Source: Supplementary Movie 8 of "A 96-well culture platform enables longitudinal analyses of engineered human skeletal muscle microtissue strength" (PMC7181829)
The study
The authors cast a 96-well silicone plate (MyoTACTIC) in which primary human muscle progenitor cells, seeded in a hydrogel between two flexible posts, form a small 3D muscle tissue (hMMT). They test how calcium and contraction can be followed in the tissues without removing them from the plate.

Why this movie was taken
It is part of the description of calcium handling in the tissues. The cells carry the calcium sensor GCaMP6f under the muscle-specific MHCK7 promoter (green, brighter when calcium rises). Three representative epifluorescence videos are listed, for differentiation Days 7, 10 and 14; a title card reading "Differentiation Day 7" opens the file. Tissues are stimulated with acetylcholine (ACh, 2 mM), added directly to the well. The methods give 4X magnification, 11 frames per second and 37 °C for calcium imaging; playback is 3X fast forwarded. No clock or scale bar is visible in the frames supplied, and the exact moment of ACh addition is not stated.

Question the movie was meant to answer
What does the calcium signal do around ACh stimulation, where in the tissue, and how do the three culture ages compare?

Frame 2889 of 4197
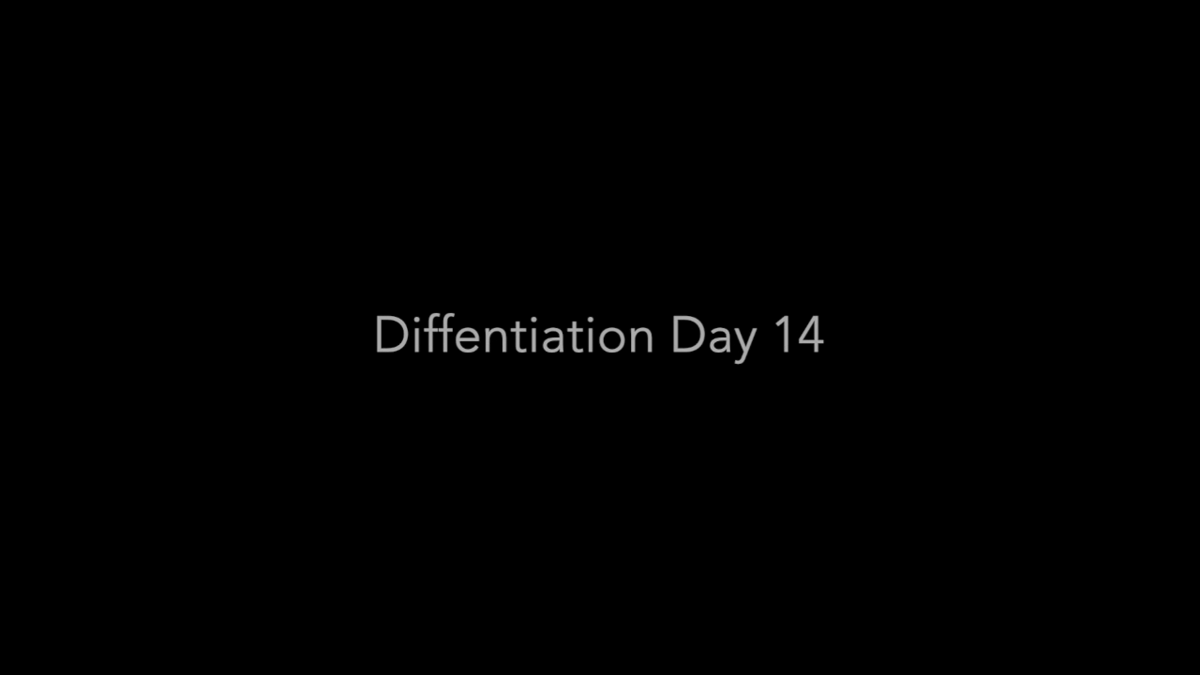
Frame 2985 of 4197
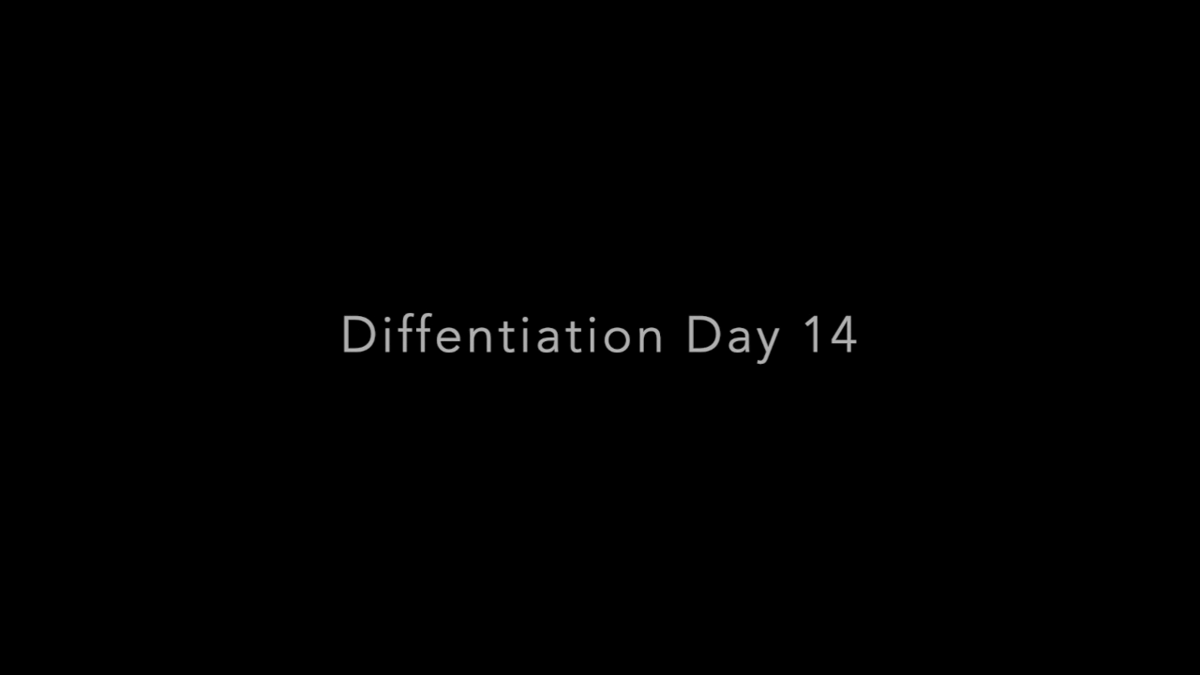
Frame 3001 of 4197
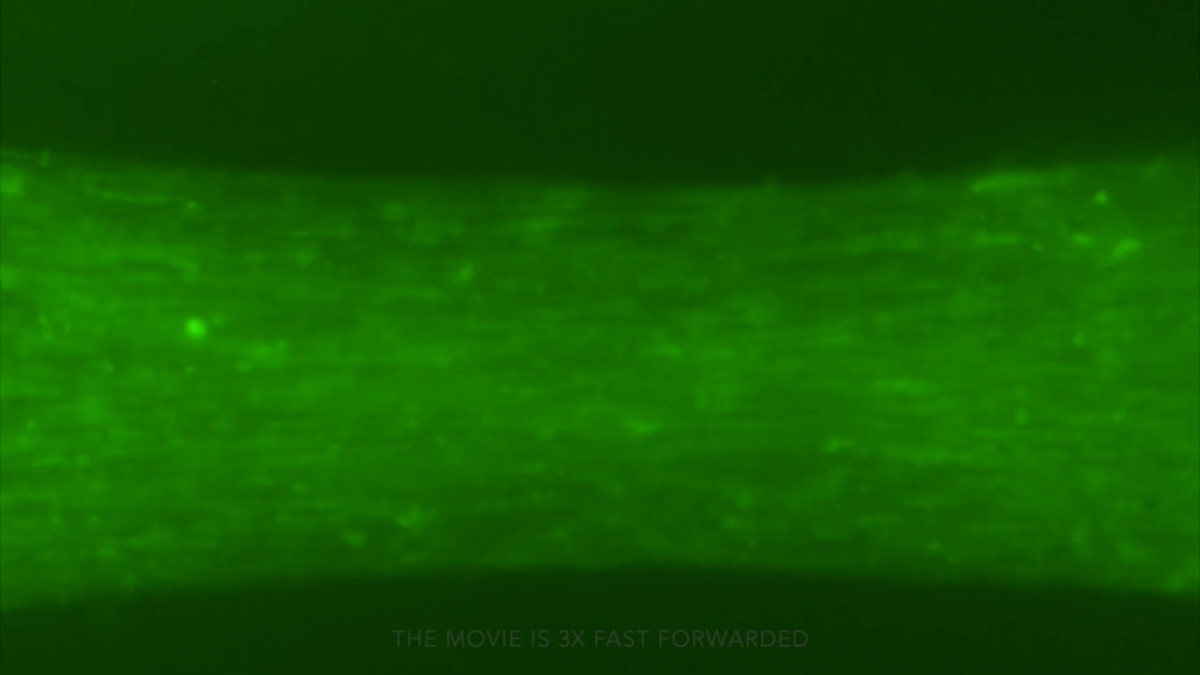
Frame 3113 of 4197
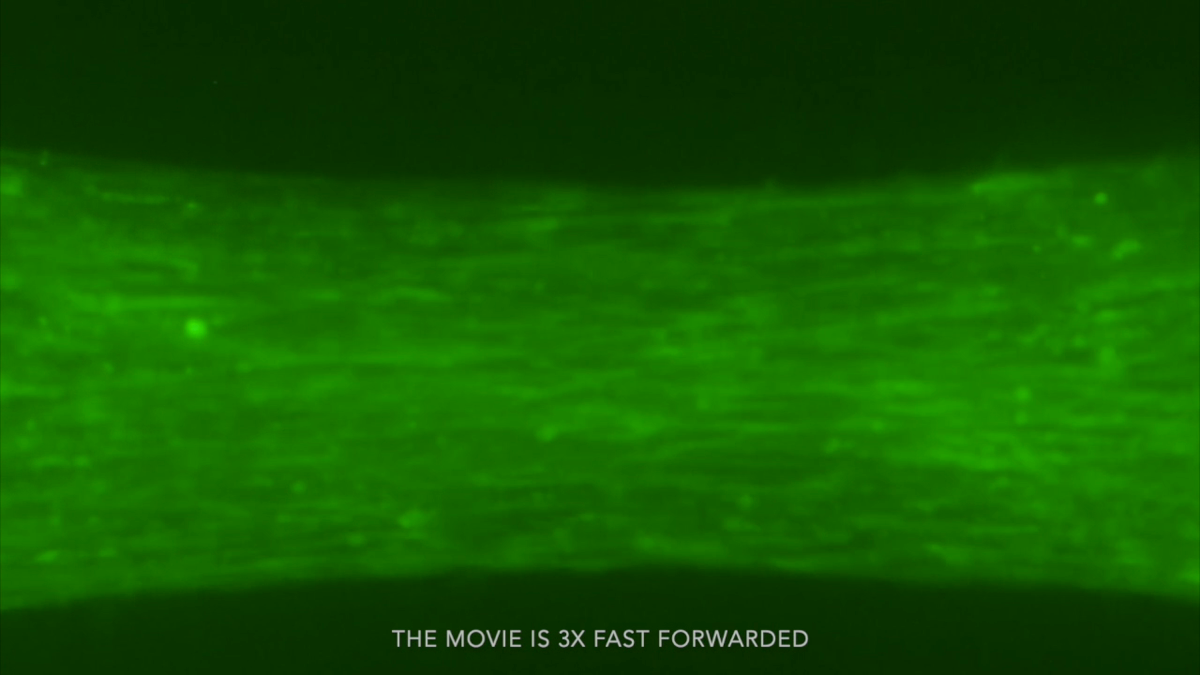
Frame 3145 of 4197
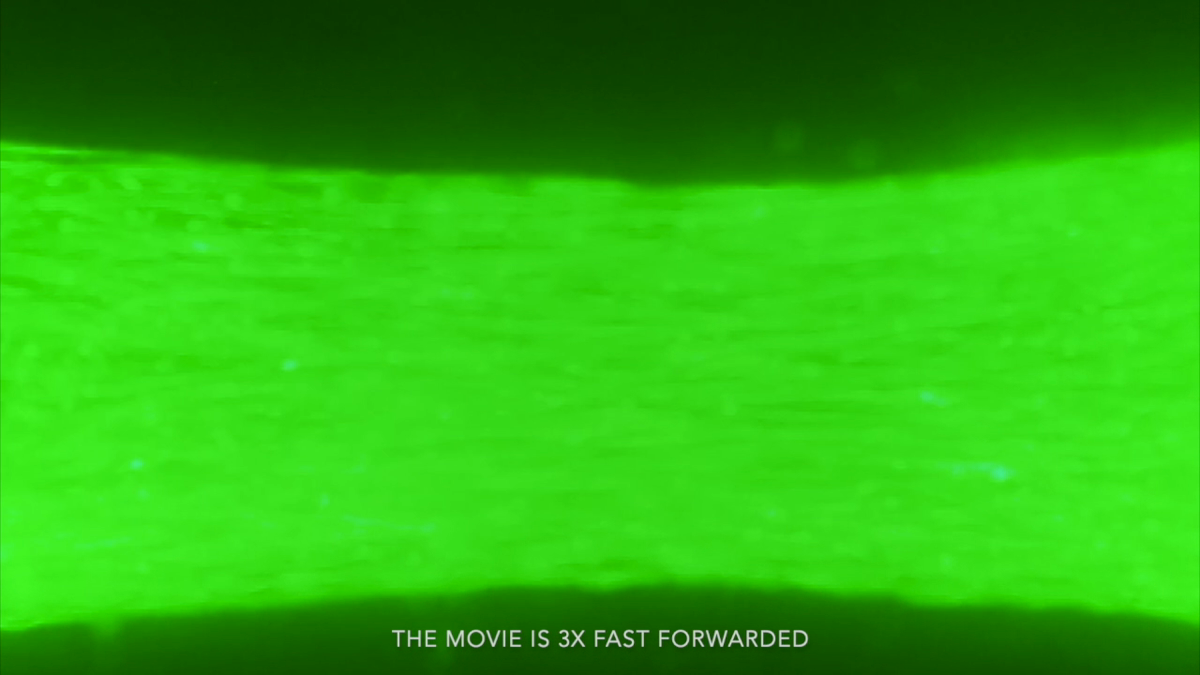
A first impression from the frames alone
Clipped frames still hold a trace of the calcium peak, and it moves to the last-recruited cells and then vanishes during relaxation. The GCaMP6f display is near its ceiling, but small off-hue spots mark pixels that probably exceed it. At 3145 they are few, mostly in the early-responding half. At 3207 they are many and cluster in the late-filling corner, with some left in the early half. By 3317 almost all are gone, although the main signal still looks full. This suggests the brightest state passes from early to late myotubes and calcium is already falling by 3317, when the notes put shortening at about 1%. It would support hidden calcium decline, rather than fatigue at constant calcium, as the cause of relaxation. Day 10 shows a sparser version: spots at 1893, largely gone at 2003.

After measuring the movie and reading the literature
Blue-tinted spots mark brightest calcium, but mislead about relaxation
In lab-grown human muscle given acetylcholine, regions that light up late also reach peak calcium-sensor brightness late at all three ages, but the blue-tinted spots that mark the very brightest pixels also fade in electrically stimulated muscle that stays contracted, so their loss does not show that falling calcium causes relaxation.

The link the first reader drew from spots to relaxation fails its control, in 2 of 2 electrically stimulated tissues that show many spots. In the Day 14 tetanus of Movie S7 the spots fall 93% while green drops by about one level and the tissue shortens slightly further; the S9 tetanus loses 28% likewise. Later tetani stay as short as the first, by direct registration, with far fewer spots. Spots do not recover after rest, so bleaching may share the blame. Spot count is a threshold amplifier, not a gauge of the calcium that holds contraction.

What was seen stands. When acetylcholine reaches the Day 14 tissue nearly every myotube lights up, and blue-tinted spots ride on the flat green. They follow brightness: green flattens below 250 while blue keeps climbing. They stay with the moving tissue, recur in successive tetani and are absent when d-tubocurarine blocks the response. Which cells show them may reflect sensor amount or thickness; that is untested.

The order is also real. At Day 14 spots peak at 3172 in three regions and at 3200 in the last-filling corner, about 2.8 s later. Regions that start late peak late in 3 of 3 acetylcholine tissues: rho 0.56, 0.73 and 0.63 at Days 14, 10 and 7. Against a simple handover, Day 10's late lower-left quadrant never reached the spot threshold, and the Day 14 fall is only weakly tied to onset (rho 0.26). Why some regions start late is unknown.

The signal does decline by 3319, but this is not hidden: green falls slowly and Fig 4d plots it. Fig 3 gives post movement for tetanus only, so the paper offers no acetylcholine force trace to compare in the figures seen.

Day 14 shortening begins to fade at 3172, before the corner spots peak. In 3 of 3 acetylcholine tissues half the shortening is lost with green at 91-99% of its display rise, at levels accompanying held shortening in same-age tetanus. That hints that signal and shortening separate, the opposite of the first reading. It is weak: one tissue per age, small Day 7 motion, unmatched Day 14 baseline, tracking methods that disagree by several pixels, no force, and a compressed display. Hidden calcium decline above the sensor range is not excluded.

Verdict: spots and regional order confirmed; causal reading not supported. Raw camera data, a low-affinity sensor and post deflection in one run would decide.

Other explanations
1. Video-encoding artefact unrelated to intensity: about 0.05. Against: smooth time courses, co-motion, recurrence.
2. Contraction concentrating or thickening tissue sets the spots: about 0.15 as main cause. For: mean blue peaks (3172-3186) near peak shortening (3165-3172); the upper-left strip narrowed slightly while its spots rose. Against: fade at held shortening.
3. Bleaching: likely contributor, about 0.25 for part of the fade. For: spots do not recover after rest between tetani (S7 Day 14 first tetanus ends its plateau at 2714 and the second reaches only 4525 against 31605-36984 at first; S9 likewise). Not separable from sensor decline there. Against as sole cause in ACh: corner spots rise while others fall.
4. Sensor amount, cell thickness or focus decides which cells show spots: about 0.7, compatible with the main explanation. Untested; spot pixels are only 2.1 levels brighter than surroundings before ACh.
5. Hidden calcium decline above the sensor's range causes relaxation: about 0.2; cannot be run without raw data or a low-affinity sensor.
6. Relaxation at high indicator signal (weakened contractile response, or light from non-contracting cells): about 0.4, see novel case.

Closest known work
Nearest: PMC7181829 (opened): whole-ROI ACh rise and decay plotted for the same tissues. Left as new: regions that start late peak late (3 tissues), and relaxation compared with the trace.
PMC4337710 (opened by passages): human myobundles, MHCK7-GCaMP6, an ACh calcium trace and a separate ACh force trace, amplitudes like tetanus. Same response; not aligned in one tissue and no spatial order in passages read.
PMC6516829 (opened by passages): 3D human muscle GCaMP6, images at 0-3 s after ACh and a time course; no regional peak or relaxation analysis in passages read.
PMC6767687 (opened by passages): human muscle receptors in cell lines, 1 mM ACh, mean weighted desensitisation time constants of 240-407 ms; plausible loss of drive, much faster than the decay here.
PMC13264364 (opened by passages): carbachol in 2D human myotubes, depolarisation peaks then declines; no shortening in passages read.

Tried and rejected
Green-only timing at Day 14: too flat to rank regions. Halo outside tissue as a linear meter: steps at 3207-3221 and mixes with edge motion. Fixed-window maps: tissue shifts up to about 30 px, replaced by co-moving maps. Cumulative length across Day 14 tetani (end 63 px versus start 22 px) is contradicted by direct registration (-3.0 to -5.6 px) and treated as drift. Local strain in the late corner: a few px, inconsistent between strips. My first draft said the order was testable only at Day 14; tested at Days 7 and 10, it repeats. Displacement step of a check failed on a software argument; rerun in a check.

